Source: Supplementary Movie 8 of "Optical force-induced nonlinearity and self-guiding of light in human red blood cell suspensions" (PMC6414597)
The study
The authors suspend washed human red blood cells from anonymous donors in isotonic, hypotonic or hypertonic buffer, send laser beams through the suspensions, and use a home-built optical tweezers microscope to examine the optical forces acting on the cells.

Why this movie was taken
It shows cells in hypertonic buffer (14.0 mg/mL NaCl; the paper describes such cells as shrunken, irregular and spiky) with a 960-nm continuous-wave trapping beam, 100 mW, through a 40x objective of NA 0.65. It is a comparison for Movie 7, taken under the same conditions except NA 1.3. One greyscale panel recorded by a CCD camera; no fluorescent marker is mentioned. The dashed green circle is a drawn overlay marking the beam position, not a signal. No clock or scale bar is visible in the frames supplied; frame interval and pixel size are not stated. The last frame is black apart from the circle; the reason is not given.

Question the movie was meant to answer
How, if at all, do the cells move relative to the beam position with this lower-NA objective?

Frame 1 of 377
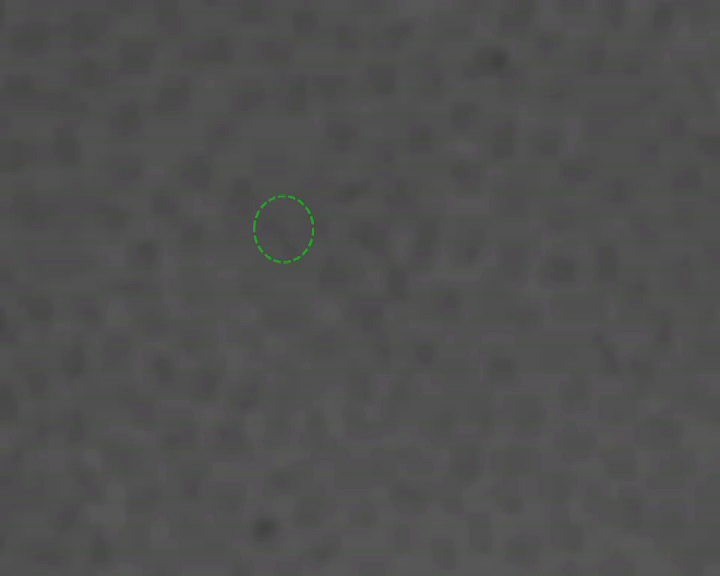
The system is a crowd of human red blood cells, each essentially a membrane bag of concentrated haemoglobin backed by a spectrin skeleton, with no nucleus and no motor for swimming. Any directed travel must therefore come from outside: flow, settling, heating or light. At 14.0 mg/mL NaCl, roughly 1.6 times the salt of isotonic saline, water leaves the cells, largely through aquaporin-1 as known from other work. This shrinks and crenates them and concentrates their haemoglobin, which raises their refractive index above the buffer and should strengthen their interaction with light. The experiment asks whether a 960-nm beam focused at only NA 0.65 can still move them. Its gradient force should draw cells sideways toward the axis, while scattering pushes them along the beam; a looser focus generally weakens the gradient, especially axially.

At this moment the cells are dispersed, appearing as many faint, small dark bodies across the field, with no cluster or depleted ring around the marked beam position and no distinct cell held inside it. The cells are too blurred to show their spikes, and many probably lie outside the focal plane. This single frame cannot tell whether the beam is already on, so it serves as the baseline for any later gathering.

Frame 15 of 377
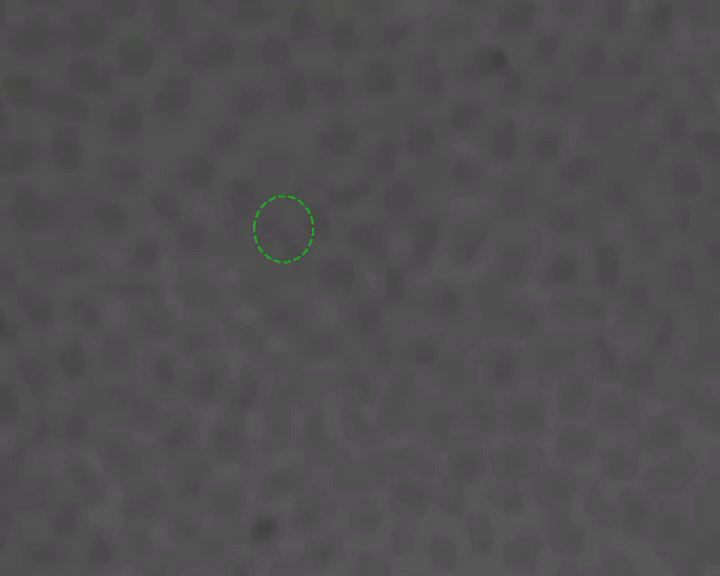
The cells stay essentially where they were. The same individuals, both those bordering the marked position and those far from it, keep their places and spacing, and none enters the circle. Neither a shared drift nor inward travel is detectable, so bulk flow is negligible here and any sideways pull is so far too weak or too brief to show, or the beam is not yet on. The two darkest distant spots are no guide to drift: they recur at nearly the same places in the NA 1.3 movie despite its larger image scale, so they are probably specks in the optics, not cells. Cells this size diffuse slowly, and many have probably settled near the chamber floor, where drag from the surface or weak adhesion would slow them further.

The cells' rounded to oval outlines are easier to make out now, but this sharpening is field-wide with positions unchanged, so it more likely reflects video encoding than swelling or rising into focus. It does refine the baseline: the cells are closely spaced across much of the field, more so than the first frame suggested, leaving plenty within reach if an attraction develops.

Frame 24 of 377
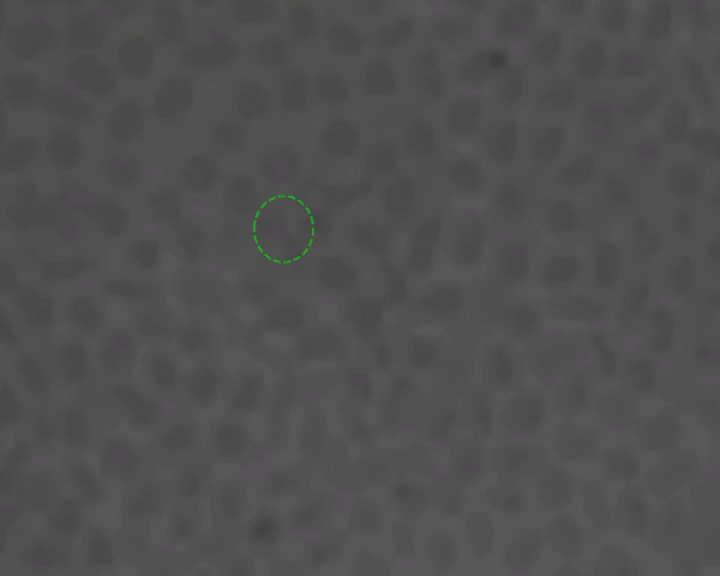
The cells are still holding their places: those bordering the beam position and those farther out keep the same spacing, with no inward travel and no cleared zone. Over this short interval, any sideways optical pull remains below what drag or surface contact lets us see, or the beam is not yet acting.

Clearer outlines across the whole field, probably again from video encoding, now show round, oval and narrow cells side by side. The narrow ones may be tilted or edge-on cells, or cells unevenly deformed by water loss; spikes remain unresolved, so crenation cannot be confirmed here. Faint texture inside the marked area was already there and shows no clear cell boundary, so it is not evidence of capture.

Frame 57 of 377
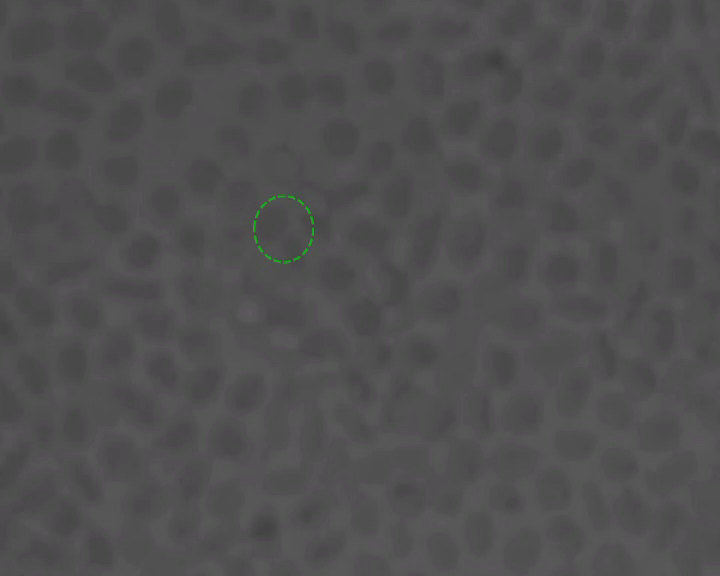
The cells near the beam are beginning to shift, while most of the layer stays put. Two cells up and to one side of the marked position creep a fraction of a cell width toward it, gradually rather than in a jump. A neighbour on the same side barely moves, and cells across the beam and farther out hold still. That argues against bulk flow and fits a weak sideways gradient pull, but steps this small could also be diffusion or jostling by neighbours, so I would call it a hint, not a demonstrated attraction.

Two cells right beside the beam lose contrast without travelling. The one just above it fades from a faint dark body to a pale, ring-like outline, and a dark cell at its border on the responding side greys out late in the interval. A transparent cell can change from dark to pale when its height relative to the focal plane changes, so axial scattering force may be lifting them, but spontaneous tumbling could look similar. A faint dark patch also becomes clearer in one half of the marked area; it may be a cell entering or an out-of-focus cell, and capture remains unproven.

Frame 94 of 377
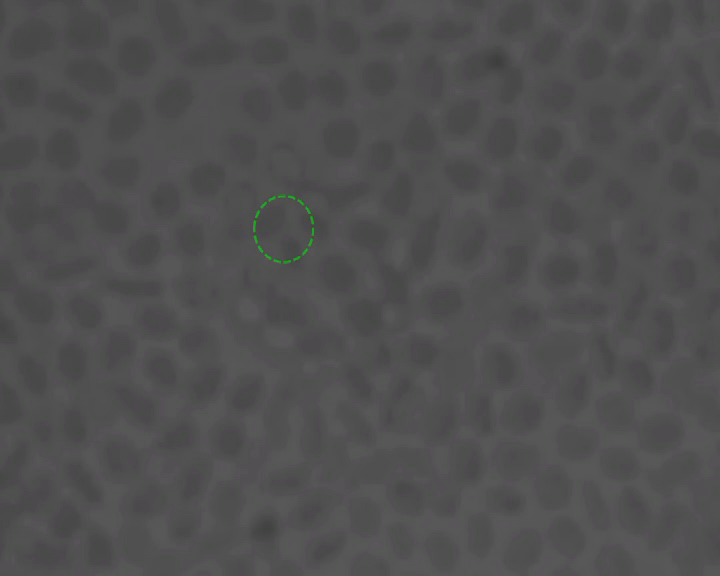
The cells on one flank of the beam continue their slow creep toward it, which strengthens the earlier hint of a sideways gradient pull. One cell up and to that side advances steadily by roughly a third of a cell width. The slightly nearer cell beside it and another farther out gain only about a tenth, in the same general direction, so nearness does not by itself set the pace. Other cells far from the beam stay put, so the whole layer is not drifting. Yet cells at similar distances across the beam barely move, so the response is not a symmetrical convergence. Uneven surface adhesion, crowding or a local current could explain that, and diffusion is not fully excluded.

The cell just above the beam remains a pale ring, and the border cell that had greyed is now little more than a faint outline that never visibly enters the marked area. Both have probably tilted or changed height, possibly under axial scattering force. The texture inside the marked area hardly changes, so no capture is evident.

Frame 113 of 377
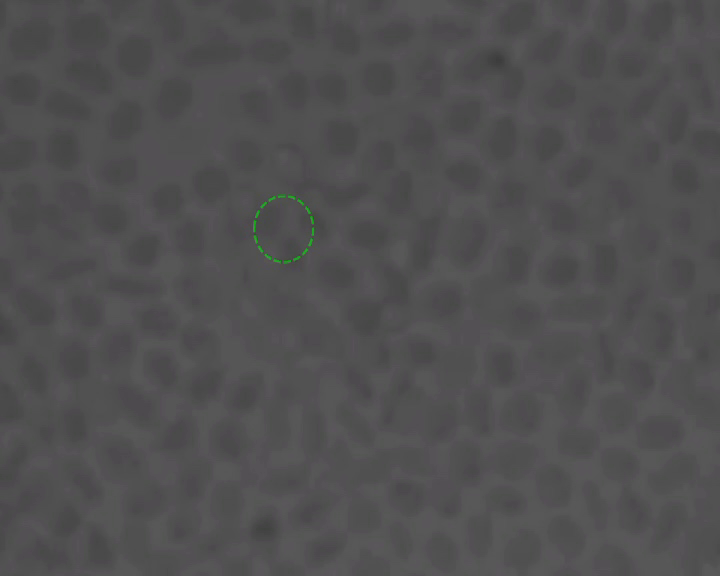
The cells on the same flank keep creeping toward the beam, so the movement now has a consistent direction over several intervals, which favours a weak sideways gradient pull over diffusion alone. The two nearest distinct cells up and to that side advance by roughly a sixth to a quarter of a cell width, while the next ones out move less. Pull that fades with distance from the axis would give this ranking, although a local, possibly heat-driven current could too. Cells across the beam and far away show little or no movement, so the response stays one-sided.

The pale, ring-like cell above the beam stays outside the marked area while its centre turns brighter than the buffer, and a similar pale spot forms where the border cell had faded. Dark-to-bright reversal fits transparent cells moving up or down through focus, as known for other phase objects (PMC3928359). The cells below the beam also lose contrast, both the dark body and the bright patches beside it. Encoding sharpens that change at the end, but the fading had begun before, so these cells are probably leaving the focal plane. No cell is clearly captured.

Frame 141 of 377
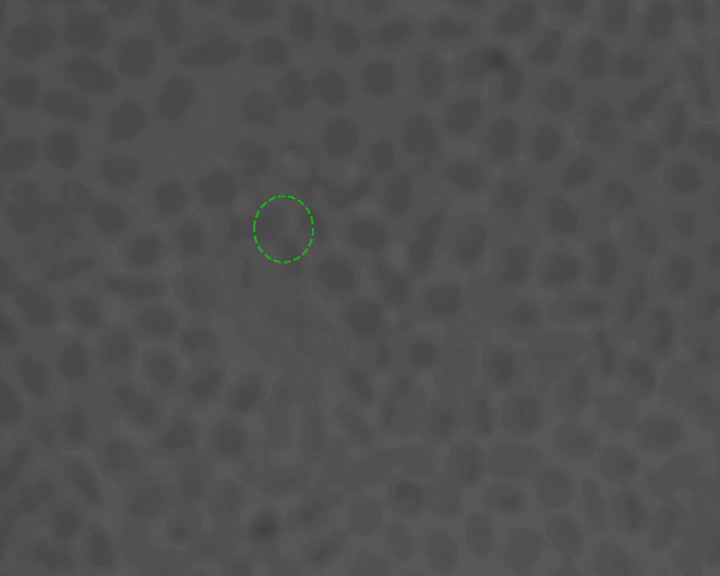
The red cells on the same flank keep edging beamward, so the slow, one-sided response persists. The bordering cell and the one above it each advance by about a quarter of a cell width, and the cell well above gains roughly a tenth, while cells across the beam and farther out barely move, again excluding whole-field drift. Their paths are mostly inward, with only a small sideways component. A weak gradient pull fits this, though a local current, possibly from heating, or jostling by neighbours could still contribute.

Two pale bodies beside the beam grow brighter: the centre of the ring-like cell, and the spot on the flank where a dark cell had faded. This continues the dark-to-bright reversal expected if cells change height through focus. The bright centre of the ring also moves sideways, but with its outline changing I would not read that as travel.

The region below the beam loses its remaining cell outlines although other cells look crisper, so those cells are defocused or gone; this does not show that the beam cleared it. The small dark patch inside the marked area persists without becoming a recognisable cell, so capture remains unproven.

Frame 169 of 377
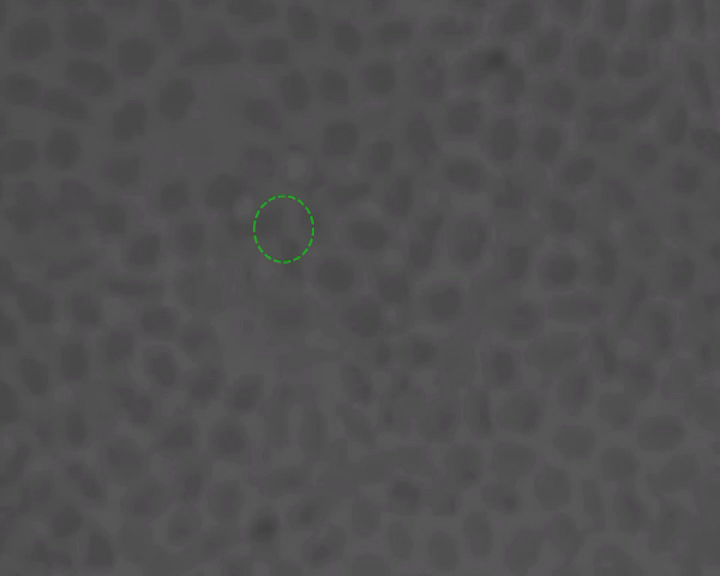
The red cells on the responding flank keep converging slowly. The cell bordering the beam on that side and the one between it and the cell well above each advance by about a fifth of a cell width, and the one well above gains about an eighth, almost straight toward the beam. Paths pointing toward one spot from different bearings favour a weak gradient pull over a uniform local current, although heat-driven inflow could look similar. Cells across the beam and farther away still hardly move, so the response remains one-sided.

The cell between them loses contrast as it nears the beam, and the pale ring fills into a compact bright patch, repeating the sequence already seen in cells beside the beam and probably reflecting a change in height.

Below the beam the scene separates in two. A faint dark patch appears midway and persists, so a defocused cell probably lies there. On its flank side the area brightens to the level of bare buffer and stays so, showing that cells previously outlined there have left the focal plane. No cell is clearly captured.

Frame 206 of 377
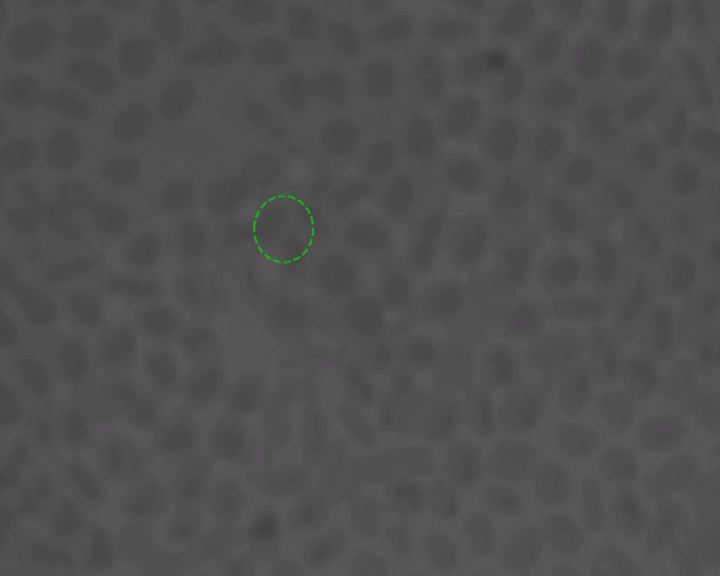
The red cells on the responding flank still edge beamward, but the bordering cell and the one behind it gain only about a tenth of a cell width over a longer interval than the last. Slower travel here suggests that resistance from packed neighbours or the chamber floor may be nearly balancing a weak inward pull. The cell well above the beam becomes narrow and slanted with little displacement, so it has probably tilted toward edge-on; optical torque can do this to red cells in other traps, but spontaneous tumbling could too. The cell between them pales into a ring, the same change that the one just above the beam made earlier, again as it comes within about two cell widths of the axis.

Just below the beam, a broad cell becomes distinct almost in place, supporting the earlier idea that a defocused cell occupied this spot. It has probably changed height or orientation. The bare patch beside it stays open. Cells across the beam and farther away hold still. Faint cell bodies now partly ring the marked area, yet none is clearly centred in it, so this is slow local crowding rather than demonstrated capture.

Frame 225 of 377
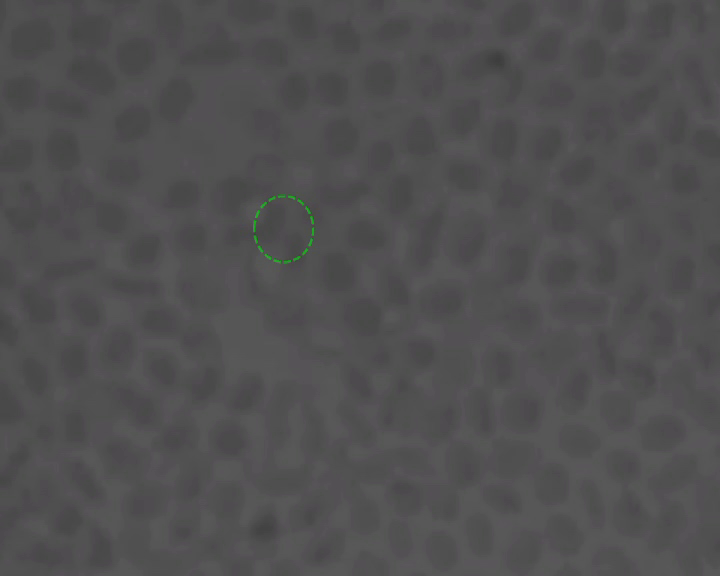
The red cells on the responding flank are still being drawn slowly beamward. The bordering cell and the one behind it advance by roughly a tenth to a fifth of a cell width, while cells across the beam and far away stay put. Most of this step appears late and abruptly as outlines refresh across the field, so video encoding probably hid a steadier creep. Speeds over single intervals are therefore unreliable, which weakens my earlier inference that resistance was nearly balancing the pull.

The slanted cell above the beam becomes broader and fainter and shifts about a fifth of a cell width inward, so its near edge-on posture was not held, giving little support for stable optical alignment. The pale ring beside the bordering cell, the bright patch just above the beam and the broad cell below it also lose contrast, perhaps by changing tilt or height, though the same refresh could contribute.

Sparse patches lie behind the crowded cells above and below this flank. The lower one is new since the early frames, so cells have left it; how much of the upper one is an older gap is less clear. No cell is clearly captured.

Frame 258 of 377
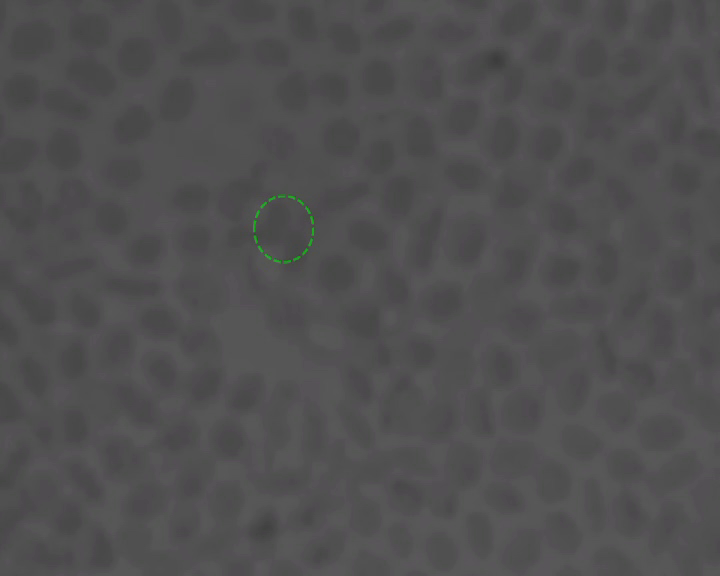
The red cells on the responding flank are still gathering toward the beam, and the cell well above it now makes the clearest move, advancing roughly two-thirds of a cell width almost straight inward as it darkens into a rounder body. The bordering cell and the one behind it gain about a seventh to a quarter of a cell width. Cells across the beam and farther away stay put, so inward paths from different bearings again favour weak lateral attraction over drift, though heat-driven inflow remains possible.

Ahead of that fast-moving cell, the bright patch just above the beam fades out, so the body that had stood there has probably left the focal plane. Its departure may have freed the way. The farther cell outpaced the nearer ones, so my earlier ranking of pull fading with distance does not hold here; crowding or floor adhesion probably sets each cell's speed. Cells at the far edge of the sparse patch above this flank hardly followed, so that gap widened, making departure part of its origin.

The pale ring-like cell narrows to a dark sliver beside the bordering cell, probably by tilting or being overlapped. No cell is clearly captured.

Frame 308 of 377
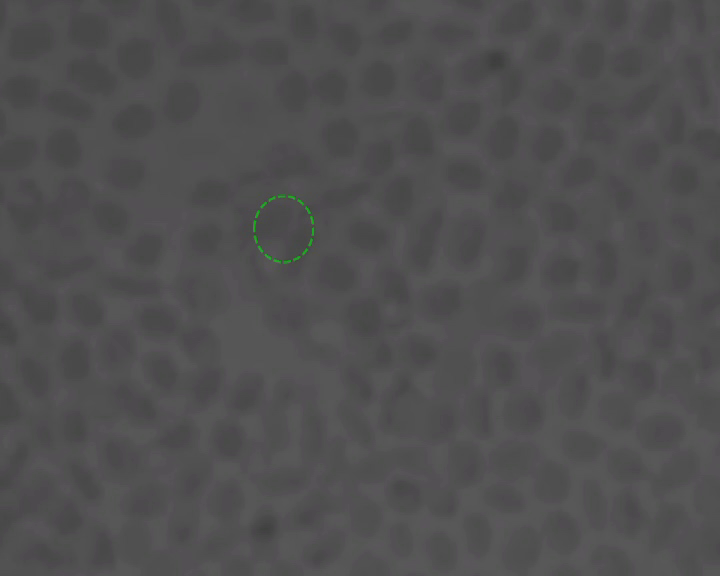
The red cells on the responding flank keep gathering toward the beam, and the bordering cell now vanishes from view at its edge. That cell dims steadily over the first two-thirds of the interval and leaves only a faint grey patch, before any neighbour has reached its place, so overlap or crowding is a poor explanation. It has probably tilted or been carried out of the focal plane, and axial scattering force would do that.

The cell behind it and the cell well above each advance by about half a cell width, gradually, and a lower neighbour level with the beam, nearly stationary until now, gains roughly a third. Their paths converge from different bearings while cells across the beam and farther away stay put, again favouring weak lateral attraction, though heat-driven inflow is not excluded. This interval is longer, so the larger steps need not mean a stronger pull.

The cell from above first darkens as it arrives, then begins to pale and broaden near the beam. The sparse patch above this flank stays open as cells leave and few follow, strengthening the case that gathering helps open it. No cell is clearly captured.

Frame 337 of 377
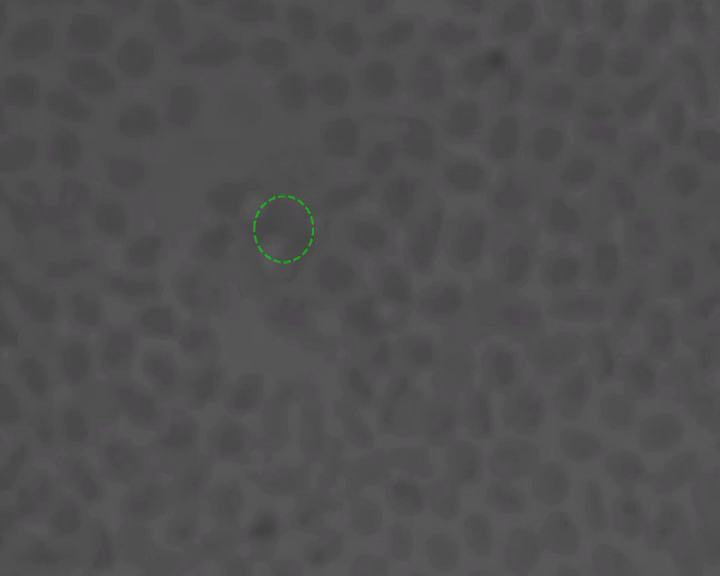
The red cells on the responding flank keep closing on the beam, while the cell that had arrived from well above fades away in place just outside the marked area, leaving that spot nearly featureless. It does not cross into the marked area as it fades, so this is not capture; like the cells before it, it has probably tilted or been pushed out of the focal plane, and axial scattering force could do that.

The next cell on this flank advances by about half a cell width into the place where the former bordering cell disappeared, and the lower neighbour gains about a quarter, both inward. Cells thus come in one after another and lose contrast near the beam, instead of piling up there. Cells across the beam and farther away stay put. The sparse patch above is now broader, as few outer cells follow, so loss still outpaces refilling. Weak lateral attraction remains the likeliest cause, with heat-driven inflow not excluded.

Inside the marked area, the dark upper part and the small bright lower patch become slightly stronger, but both were present before, so they are weak evidence that cell material has entered.

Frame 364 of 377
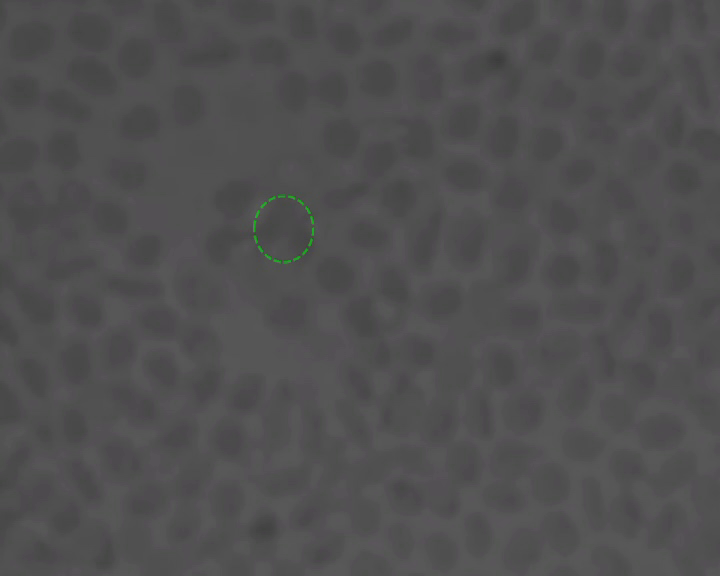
The red cells on the responding flank are still being drawn inward and now crowd against the marked area. The lower neighbour advances by roughly a fifth of a cell width and the one above it by about a sixth, bringing both almost to the beam's border. Cells across the beam and farther away hold station, so this remains local, one-sided gathering. A cell at the outer edge of the sparse patch shifts slightly beamward, but too little to refill the gap.

The faint remnant of the cell that had faded just above the beam gains a bright centre. An earlier cell at nearly the same spot passed through the same pale-to-bright stage, which supports a change in height near the beam over random tumbling.

Within the marked area, the small bright patch fades midway through while the faint dark material stays, leaving a more even interior. Any cell there has probably changed tilt or height, but without a traceable outline capture remains unproven. The cell below becomes rounder and clearer almost in place, which suggests reorientation or refocusing rather than travel. Weak lateral attraction still fits best, and nothing shows cells being driven sideways away; heat-driven inflow remains possible.

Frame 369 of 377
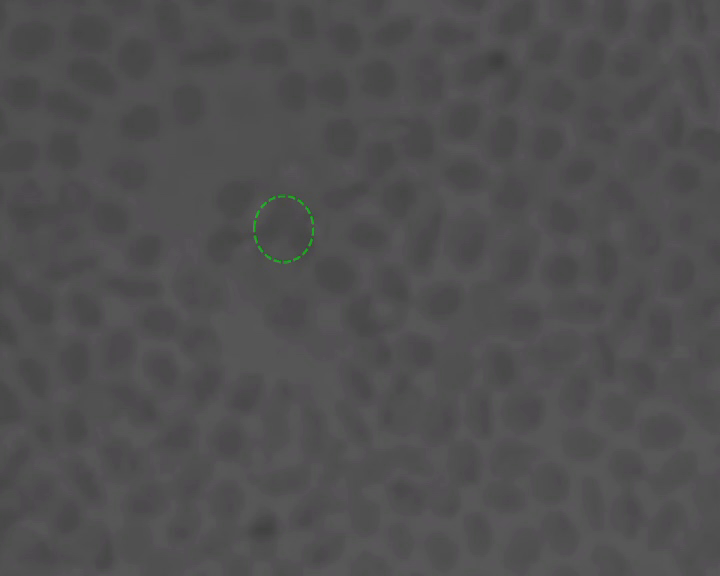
The red cells hold the gathered arrangement they had already reached, with little visible change over this very short interval. The two cells crowded against the responding flank shift beamward by at most about a twentieth of a cell width, too little to separate from flicker in their blurred outlines. Cells across the beam, the rounder cell below it and cells farther away stay put.

The sparse patches behind the flank remain open and the cells at the beam's border do not drift back, so whatever drew them in is probably still acting, although diffusion or relaxation would hardly show in so few frames. Faint dark material remains inside the marked area without a traceable cell outline, so stable capture is still unproven. The accumulated inward displacement still favours weak lateral attraction at this lower NA, with heat-driven inflow not excluded.

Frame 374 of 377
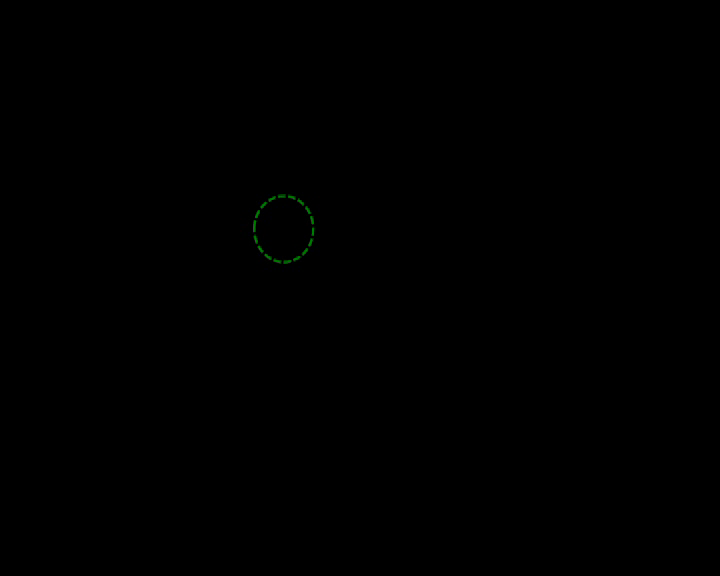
The red cells can no longer be followed, because the whole camera image is black and only the drawn beam marker remains. Cells and the buffer between them vanish together across the field, so this is a loss of picture, probably the end of the recording: Movies 7 and 9 go black at the same point. Cells leaving or bursting would still have left the background lit. My suggestion that the inward pull was still acting therefore stays untested, since no relaxation of the gathered cells can be seen.

The last visible arrangement carries the answer: several shrunken cells on one flank crept toward the beam over most of the movie, and those that came closest lost contrast one after another, leaving sparse patches, while distant cells stayed put. Weak lateral gradient attraction at NA 0.65, followed by displacement along the beam, remains the likeliest cause. The one-sidedness, possible heat-driven inflow and lack of a traceable captured cell keep that provisional, and a beam-off comparison would test it.

